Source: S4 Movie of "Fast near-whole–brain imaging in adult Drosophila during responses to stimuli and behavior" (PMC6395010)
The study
The authors use light field microscopy to record calcium or voltage signals from nearly the whole brain of head-fixed adult flies. The legs are free and touch a ball, so the fly can rest, walk or groom. A second camera films the behavior under infrared light.

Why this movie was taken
A moving ball could also give the fly visual motion signals, so the recording was made in a norpA mutant, which is visually impaired. No stimuli were given. The calcium sensor GCaMP6f is expressed in all neurons (brighter when calcium rises). Left panel: the fly on its ball, seen by the camera in front of it. Right panel: simultaneous maximum projection through depth of the brain signal, after motion correction and subtraction of the slow background, so it shows changes rather than anatomy. The projection axis is 27 degrees from the anterior-posterior axis. No clock, scale bar or frame rate is given for this movie.

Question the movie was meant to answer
In a fly with impaired vision, does brain calcium activity change with the fly's spontaneous behavior, and if so, when and where?

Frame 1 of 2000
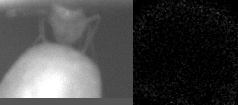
The system is the brain of a head-fixed fly and the body it controls. Descending neurons carry commands from the brain to the ventral nerve cord, whose circuits pattern the leg movements for walking and grooming; ascending neurons return news of those movements and of leg touch and proprioception. When neurons fire, calcium enters through voltage-gated channels and GCaMP6f brightens, so the pan-neuronal signal here reports pooled activity, probably mostly from the dense neuropil, with a lag and slower decay than the spikes. norpA encodes the phospholipase C that photoreceptors need for phototransduction, so its loss largely removes visual motion from the turning ball as an explanation. Any activity locked to behavior would then have to come from motor commands, leg feedback, arousal or other non-visual sources.

At this moment the fly appears to be standing, with its visible legs extended down to the ball and none obviously lifted to groom, although one frame cannot exclude a pause within a step. Its brain shows no regional calcium rise: only faint, scattered speckle, with no recognizable neuropil lit up. Because the slow background is subtracted, this darkness means no marked departure from baseline, not silent neurons. It serves as a provisional quiet reference for any later movement.

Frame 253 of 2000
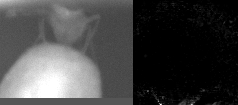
The fly keeps resting, and its brain stays close to baseline. The legs hold nearly the same posture on the ball at every sampled moment, which makes sustained walking or grooming unlikely and strengthens the earlier reading of standing over a pause within a step. Across most of the brain no neuropil brightens in a lasting way, so neurons are probably firing at a steady or scattered level that background subtraction removes. Without leg movement there should be little new motor command or leg feedback to drive a widespread calcium rise.

The exception is the lower margin of the brain, where thin oblique lines and a small patch appear, fade, return and are brightest now. If this margin is ventral, it lies near the gnathal ganglia, which control the proboscis, so local activity is possible. However, the thin contours look more like tissue edges shifting slightly, perhaps from muscle or gut movement, than a filled neuropil. I would not count them as neural activity yet.

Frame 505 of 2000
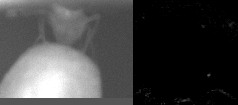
A small group of neurons on one side of the brain becomes active and quiets again while the fly keeps standing, so local activity does not need walking or grooming. A two-lobed patch at the lateral edge brightens together, is strongest partway through the interval, then dims and is gone well before its end. This filled shape and smooth rise and fall suggest neuropil calcium better than a moving edge does. The region could be lateral protocerebrum or optic lobe, and with norpA vision impaired the drive is probably internal or non-visual.

As the patch fades, a weaker, diffuse rise appears dorsolaterally on the opposite side and declines. A compact spot on that side lasts to the end, perhaps a soma or neurite with sustained calcium. One leg's contact with the ball may shift slightly, but no widespread response accompanies it. The ventral lines change into different thin contours, supporting the tissue-shift reading.

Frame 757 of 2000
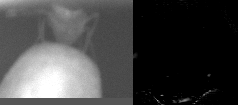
The fly still stands, and most of its brain stays near baseline, so rest continues without a widespread calcium rise. The main change is at the presumed ventral margin, where an elongated midline patch brightens, peaks partway through, loses nearly half its brightness within about 40 frames and then holds a steady plateau to the end. The plateau could be sustained calcium in gnathal neuropil, perhaps related to proboscis or feeding control, so I would now separate this filled patch from the thin contours. Yet both contours flare at its peak and vanish during its fall, as expected if muscle or gut movement displaced the ventral tissue, so part of the peak is probably movement. The contours later return as sharp thin lines while the patch stays level. No proboscis extension is visible, and the cause remains unresolved.

The lateral edge that was active earlier shows a much weaker patch from about mid-interval, suggesting slight renewed activity there. The compact spot persists but dims a little, fitting prolonged calcium in a small structure. By the end the legs have shifted slightly, but no broad brain response accompanies this.

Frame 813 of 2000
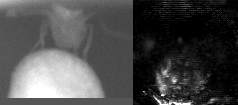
The fly leaves rest and starts moving its legs, probably walking, and its brain leaves baseline with it. The legs step into new positions, one swings out on each side at different moments, and the ball shifts and turns beneath them from about frame 763.

As the legs first move, a small ventral patch on one side of the midline brightens. Over the following steps its neighbours join, then the opposite side more weakly, until much of the ventral brain is active; the rise is gradual at first and steepens sharply near frame 809. A dorsal midline spot and a diffuse dorsolateral patch also rise. This gradual recruitment fits gnathal and nearby neuropils receiving ascending leg feedback and carrying motor commands, perhaps with arousal spreading more widely; the first brain and leg changes fall too close together to show which led. In other work walking activity sometimes progressed from gnathal to more dorsal regions (PMC10168698). With norpA vision impaired, ball motion is an unlikely visual drive.

The dorsal stripes and flaring ventral contours probably reflect brain movement, but the filled, steadily growing patches look more like calcium. The small lateral-edge patch seen at rest changes little through most of the interval, so the ventral brain is recruited well before that lateral region.

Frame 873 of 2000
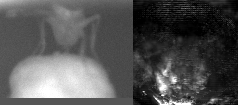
The fly keeps walking, and its brain moves from a building to a sustained, broader active state. Its legs take a new position at nearly every sampled moment, with a leg extended sideways at times, and the ball's changing outline shows it turning beneath them. The ventral patches strengthen early, ease slightly, and then step up again at the end, instead of flashing with single swings. This fits ongoing motor command and leg feedback, smoothed by slow GCaMP6f decay. The opposite ventral side fills in more weakly, and a faint haze spreads into the central brain by the end, perhaps reflecting arousal.

A lateral region beside the stronger ventral side switches on only after the ventral brain is already bright. Its rounded outline is clearest through mid-interval; its ventral part then dims a little, leaving an oblique band on its medial side. It may be optic lobe, where non-visual walking signals are known from other work, or ventrolateral protocerebrum, a main target of ascending neurons (PMC10076225). This is the region that was briefly active at rest, so it responds in both states. The asymmetry could reflect turning or uneven optical access. The dorsolateral patch weakens slightly.

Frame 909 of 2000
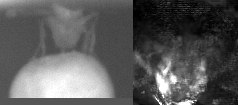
The fly keeps walking, and its brain activity grows stronger and more bilateral. The legs change position at nearly every sampled moment, with side legs separating and coming together on the turning ball. The stronger ventral patches brighten further by mid-interval and then hold, while the weaker opposite side keeps filling in until it forms a clear matching band by the end. The brightness does not follow single leg positions, so it probably reflects the continuing walking state: motor command and ascending leg feedback summed over many steps by slow GCaMP6f decay. The late gain on the weaker side means fixed optical access cannot explain all of the earlier asymmetry, although some remains.

The lateral region does not switch off: its oblique band brightens steadily by about half, while its rounded part changes less. Sharing the timing of the ventral gain suggests a common walking-related drive to both. The central haze strengthens and a faint rise reaches the opposite lateral side, perhaps reflecting arousal. The very bright ventral margin is still hard to separate from tissue movement.

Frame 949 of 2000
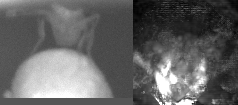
The fly keeps walking, and its brain activity holds before taking a further, broader step up. Legs on both sides change position through the interval, and the ball's changing outline shows it turning beneath them. Over the first half, the paired ventral patches stay near their earlier level. They then strengthen toward the end, and the haze across the central brain becomes clearly brighter, reaching dorsolaterally on both sides. The lateral region beside the stronger ventral side brightens with them.

This late rise comes with the most vigorous movement of the interval: leg motion and a large jolt of the ball peak at its end, within a few frames of the steepest brain rise. Activity therefore seems graded with walking vigor, through stronger motor command, leg feedback or rising arousal, while GCaMP6f summation helps keep the signal high. Similar proportional gains across ventral, lateral and central regions suggest a shared drive. The dorsal-most brain stays near baseline, so the response remains regional. The ventral edge also shifts as it flares, so tissue movement may contribute there, but it explains the diffuse central rise less well.

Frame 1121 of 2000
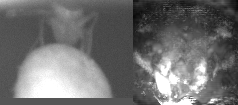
The fly nearly stops stepping for a moment and then walks on, and its brain activity dips and recovers with it. Leg movement weakens, and around frames 1009 to 1025 the legs hold almost one posture on a nearly still ball; the ventral, lateral and central signals fall by about 10 to 25% by then. When vigorous stepping and a large ball jolt return near frame 1037, these regions rise together, and a further step up follows at the end, when the haze reaches farthest dorsally. This parallel course ties ventral and central activity to how strongly the fly is walking, as motor command, leg feedback or accompanying arousal would predict, with GCaMP6f decay smoothing the dip.

Dorsolateral patches behave differently. Both build through the interval, the one on the weaker ventral side more strongly, and neither falls during the near-stop, so they probably follow a slower, state-related drive; they may lie in superior or lateral protocerebrum. The opposite lateral region also brightens, making that response more bilateral. The earlier regional limit was therefore temporary, although the dorsal edge stays mostly dark. A thin lateral line and flaring ventral margin could still reflect tissue displacement.

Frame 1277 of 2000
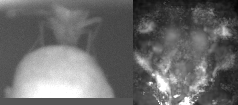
The fly appears to slow or pause its walking late in the interval, and its ventral brain activity falls while dorsal activity persists. Its legs take new positions on the turning ball at first, but over the last two sampled moments they hold nearly the same posture and the ball's outline barely changes. The paired ventral patches stay strong until then and drop clearly at the end, more completely on the side that was weaker. Reduced motor command and leg feedback, followed by GCaMP6f decay, would explain this, although a brief slowing cannot yet be told from a stop.

Before this drop, the dorsolateral patches strengthen on both sides and two rounded areas flanking the midline emerge from the haze. These, with a speckled dorsal patch on one side, remain as the ventral signal falls. This separation supports a slower, state-related drive to dorsal neurons, perhaps neuromodulatory, rather than a simple copy of stepping. The lateral regions also remain active but somewhat dimmer.

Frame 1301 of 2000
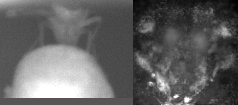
The fly has stopped walking, at least for now, and its brain activity runs down gradually instead of switching off. The legs keep one posture on a ball whose outline no longer changes, so the earlier uncertain slowing now reads as a real pause. With stepping halted, motor command and leg feedback to the ventral brain should fall. The paired ventral patches dim smoothly at each sampled moment, without new flashes, and the stronger side keeps a bright core. Falling firing and GCaMP6f decay probably both contribute; without a frame rate they cannot be separated.

The haze between these patches and the lateral regions also fades. The two rounded areas flanking the midline and the dorsolateral patch on the stronger ventral side change much less, while the opposite dorsolateral patch and speckled dorsal area weaken modestly. This supports a slower, state-related drive outlasting stepping. Compact bright spots at the ventral margin persist while the legs are still, so leg movement alone does not explain them.

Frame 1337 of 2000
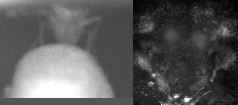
The fly stays still, and its brain keeps relaxing toward baseline at different rates in different regions. The legs hold one posture on an unmoving ball, so no new stepping should be driving motor commands or leg feedback. The paired ventral patches fade smoothly, and the core on the stronger side loses about two fifths of its remaining brightness. The central haze between them falls by a similar fraction but is still present. This orderly decline without new flashes fits neurons leaving the walking state, with GCaMP6f decay smoothing the fall.

The rounded areas flanking the midline weaken little relative to the fading haze around them, while both dorsolateral patches and the speckled dorsal area now dim visibly. The slower drive therefore outlasts stepping but is probably waning in part. The lateral regions lose less than the ventral core, again suggesting partly separate control. At the ventral margin, a thin oblique line sharpens while the legs are still, which points to tissue shift, perhaps from gut or head muscles, rather than calcium.

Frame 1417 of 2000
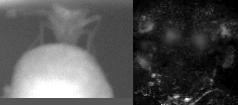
The fly stays still, and its ventral brain finishes leaving the walking state. The legs keep their posture on a ball that barely moves. The paired ventral patches fade steadily, with no new flash, until the weaker side is nearly at baseline and the stronger side keeps only compact spots. With motor command and leg feedback presumably low, firing has probably returned near its resting level as GCaMP6f decayed. The lateral regions also dim clearly, so their separate control delays their decline but does not prevent it.

The two rounded areas flanking the midline hold nearly constant, so my earlier suggestion that the slower drive was waning does not apply to them. Calcium left over from walking should have fallen too, which favours continued firing, perhaps state-related, although imperfect background subtraction remains possible. The dorsolateral patches outlast the ventral ones but weaken modestly, more on the weaker ventral side.

The thin ventral line lengthens into an arch while the legs are still, further evidence for slow tissue displacement.

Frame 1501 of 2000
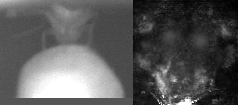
The fly ends its rest and starts moving its legs again, and its ventral brain switches back on. For most of the interval the posture is fixed and the ventral brain stays near baseline. Faint patches then appear on both ventral sides while the visible legs still look still. By the end the legs have new positions, one reaches sideways, the ball has shifted, and both sides are bright, the previously stronger one leading.

The repeated pattern ties this activity to movement, and with norpA vision impaired, motor command and leg feedback are the likely sources. The early rise could be a premotor signal, but streaking across the brain at that moment suggests it was already being jolted, perhaps by unseen legs or body muscles.

The dorsolateral and lateral regions do not join yet, consistent with separate, slower drive. The rounded midline-flanking areas dim gradually before movement, so I was wrong to exempt them from the waning. The flaring ventral margin probably includes tissue displacement.

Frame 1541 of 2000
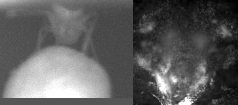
The fly has entered a second walking bout, and its brain activity builds again, most strongly in the ventral regions. The legs take new positions at most sampled moments, spreading on both sides and at one point reaching out sideways, while the ball shifts and turns beneath them. The stronger ventral patch brightens and enlarges through successive steps, and the opposite side fills into a continuous band by the end. Such steady growth, rather than flashes with single swings, again fits motor command and leg feedback summed by slow GCaMP6f decay.

The lateral region beside the stronger ventral side rises alongside, becoming distinct by about mid-interval, and faint spots appear just dorsal to it. The opposite lateral region rises only slightly and then levels off. Repetition of this asymmetry suggests a reproducible recruitment pattern, though a turning bias could contribute.

The central haze is dimmer than the ventral patches but gains about as large a fraction, so it seems to share their drive. The dorsolateral patches, already raised from the first bout, gain a little, and the midline-flanking areas do not stand out further from the haze. Both are consistent with slower drive that only loosely follows stepping.

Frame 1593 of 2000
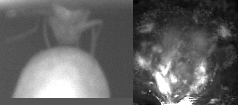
The fly keeps walking, and its brain activity strengthens and begins to spread inward, as it did in the first bout. The legs take new positions at every sampled moment, including a raised front leg and sideways reaches on each side, while the ball's outline keeps changing. The ventral patches stay bright through these steps, and the weaker side gains most clearly late on. This again fits motor command and leg feedback summed by slow GCaMP6f decay.

A pair of small spots dorsal to the active lateral region brightens from early on. A diffuse band then extends from the stronger ventral side toward the central brain and is clearest by the end. This central haze follows the ventral rise, so it is probably slower recruitment, perhaps by arousal. The dorsolateral patches do not join, and the one on the stronger ventral side even dims, which supports separate control.

The ventral midline margin flares into streaks, more like tissue displacement than calcium alone.

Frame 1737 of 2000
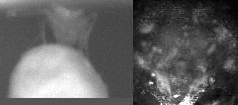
The fly ends its second walking bout, and its ventral brain begins to leave the walking state again. The legs take new positions on the turning ball at first, move more weakly from about frame 1673, then hold one posture from about frame 1709. The paired ventral patches stay strong to about frame 1653, ease as stepping weakens, and dim smoothly on both sides after the stop, as does the central haze. Repetition of this run-down strengthens the link to motor command and leg feedback, with GCaMP6f decay smoothing the fall.

Within the bout, well before the stop, the lateral region beside the weaker ventral side more than triples in brightness over about 40 frames and peaks near frame 1653, and the dorsolateral patch above it spreads. The peak falls in a stretch of vigorous leg swings, and the signal declines before the legs halt. This looks like a burst of firing, perhaps tied to a turn, in non-visual input to optic lobe or lateral protocerebrum; it is unlikely to be a response to the halt. The lateral asymmetry is therefore not fixed within this bout.

The opposite dorsolateral patch and an elongated patch medial to the burst persist as ventral activity falls, consistent with slower drive.

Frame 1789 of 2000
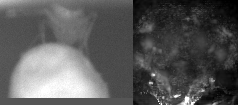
The fly stays still, and as its ventral brain leaves the walking state, a matched pair of lateral areas becomes active. The legs hold one posture on a ball that only creeps slightly, which confirms the stop. The paired ventral patches, the central haze and the elongated medial patch dim smoothly, as expected when motor command and leg feedback fall and GCaMP6f decays. The earlier lateral burst also keeps fading.

Against this decline, a rounded area on each side, ventral to the dorsolateral patches, brightens. Both begin about 30 frames after the legs stop, peak together near frame 1769 and then weaken; neither side clearly leads. Because they rise after stepping has ended, they cannot be residual walking calcium. They may be protocerebral neuropils released from inhibition at the halt, or driven by internal state or unseen antennal or body movement. Some ascending neurons that encode rest target the ventrolateral protocerebrum (PMC10076225), but no label here identifies the region. Their bilateral, smooth time course argues against tissue shift. Stopping is therefore not just a loss of activity, although one event cannot show that the halt triggers this rise.

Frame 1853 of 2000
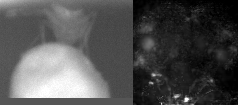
The fly stays still for nearly the whole interval, and its paired lateral areas become active a second time while the ventral brain falls to near baseline. The filled ventral patches, the central haze and the elongated medial patch dim steadily, as expected with little motor command or leg feedback and decaying GCaMP6f.

Against this decline, the rounded lateral areas first stay dim, then brighten together, peak past mid-interval and weaken, the side with stronger ventral activity remaining brighter. A second rise well after the stop weakens my idea of release from inhibition at the halt. It fits spontaneous, bilaterally coordinated activity better, perhaps driven by shared input or internal state, although unseen body movement remains possible.

The dorsolateral patches wane slowly. Thin arches outline the fading ventral patches on both sides, perhaps tissue edges or residual tract calcium. By the end the legs and ball may shift slightly, without an immediate ventral rise.

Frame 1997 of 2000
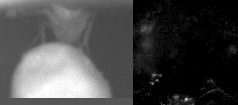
The fly keeps resting, and its brain returns most of the way to the quiet state seen before the first walk. Its legs and the ball shift only slightly, and the filled ventral patches do not return, as expected if motor command and leg feedback stay low.

The rounded lateral areas brighten together twice more, near frames 1869 and 1929, before both fade. The side with stronger ventral activity keeps most of its amplitude, while the other becomes weaker, especially in the last rise. Repeated, bilaterally timed rises suggest recurring shared drive rather than one event tied to the halt. The lateral region below fades steadily. The dorsolateral patch above dips, brightens again just after the last of these rises and dims once more by the end, so it is not simply decaying and may receive related state-dependent input.

A thin ventral arch sharpens and fades without leg movement, so it is probably displaced tissue. Overall, both bouts in this visually impaired fly recruited ventral brain broadly, while resting activity stayed local, which supports non-visual drive but does not separate motor command, leg feedback and arousal.

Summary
Brain and leg circuits form a loop: descending neurons command the ventral nerve cord, and ascending neurons report leg movement and touch. Pan-neuronal GCaMP6f shows pooled calcium in the brain part of this loop. Only frame numbers are available for timing.

The fly rested from frame 1 to about 760, and its brain stayed near baseline except for small local events. It began stepping near 763; paired ventral patches, probably gnathal and nearby neuropil, switched on. Activity then spread in steps to lateral, central and dorsolateral regions, dipped when stepping nearly stopped near 1009–1025, and peaked near 1217. Stepping stopped near 1251. Ventral activity faded by 1417, while dorsolateral and midline-flanking areas declined later.

A second bout, from about 1491 to 1709, again recruited the ventral brain most strongly, with a lower central peak. The ventral signal then ran down, paired lateral areas rose four times during rest, and most of the brain was near baseline by 1997.

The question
Yes: in this visually impaired fly, brain calcium changes with spontaneous behavior. Both walking bouts brought a broad rise, strongest ventrally and spreading laterally and centrally (763–1217 and 1491–1653), and both stops brought a ventral decline (1251–1417 and 1709–1853). Activity also followed vigor: ventral brightness over the whole movie closely follows leg movement summed with slow decay (correlation about 0.98), and the steep brain rises accompany the largest leg and ball movements. Rest showed mostly local activity (1–757).

The movie answers when and broadly where clearly for this fly, but only partly in anatomical detail, because depth is projected, the brightest ventral areas saturate and no regions are labelled. One fly, two bouts and no grooming limit generality, although the same paper's S3 movie, without stimuli, also brightens during movement, most strongly ventrally, and flies with painted eyes showed similar global activity (PMC10168698). Impaired vision makes ball motion an unlikely drive, but motor command, leg feedback and arousal are not separated. The ventral margin may include tissue movement.

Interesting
1. Midline-flanking and dorsolateral areas stay active after stepping stops (1251–1417), while ventral activity fades; the dorsolateral patches also do not dip with the near-stop at 1009–1025. This could be a slow arousal or neuromodulatory state. I am fairly sure of the order, unsure of the cause; imperfect background subtraction is possible. Image a calcium-insensitive fluorophore alongside GCaMP, then silence dopaminergic or octopaminergic neurons.

2. Paired lateral areas brighten together four times during rest (peaks near 1769, 1829, 1869 and 1929), one side weakening with each rise. Shared internal drive, rest-encoding ascending input or unseen antennal or body movement could cause this. I am fairly confident it is calcium, because the areas are filled and change smoothly. Record many rests with antennae and abdomen filmed, and identify the neurons with sparse driver lines.

3. The steepest brain rises during walking come about 8–16 frames before bursts of leg and ball movement. This could be premotor activity, but temporal smoothing or imperfect alignment of the two panels could also produce it; confidence is low. Repeat with hardware-synchronized, unfiltered data and compare with passively moved legs.

4. The same ventral side is stronger in both bouts (757–873 and 1485–1541). This could reflect a turning bias or uneven optical access; confidence is low. Compare ventral asymmetry with measured ball rotation during left and right turns, and re-image with the head mounted at a different angle.

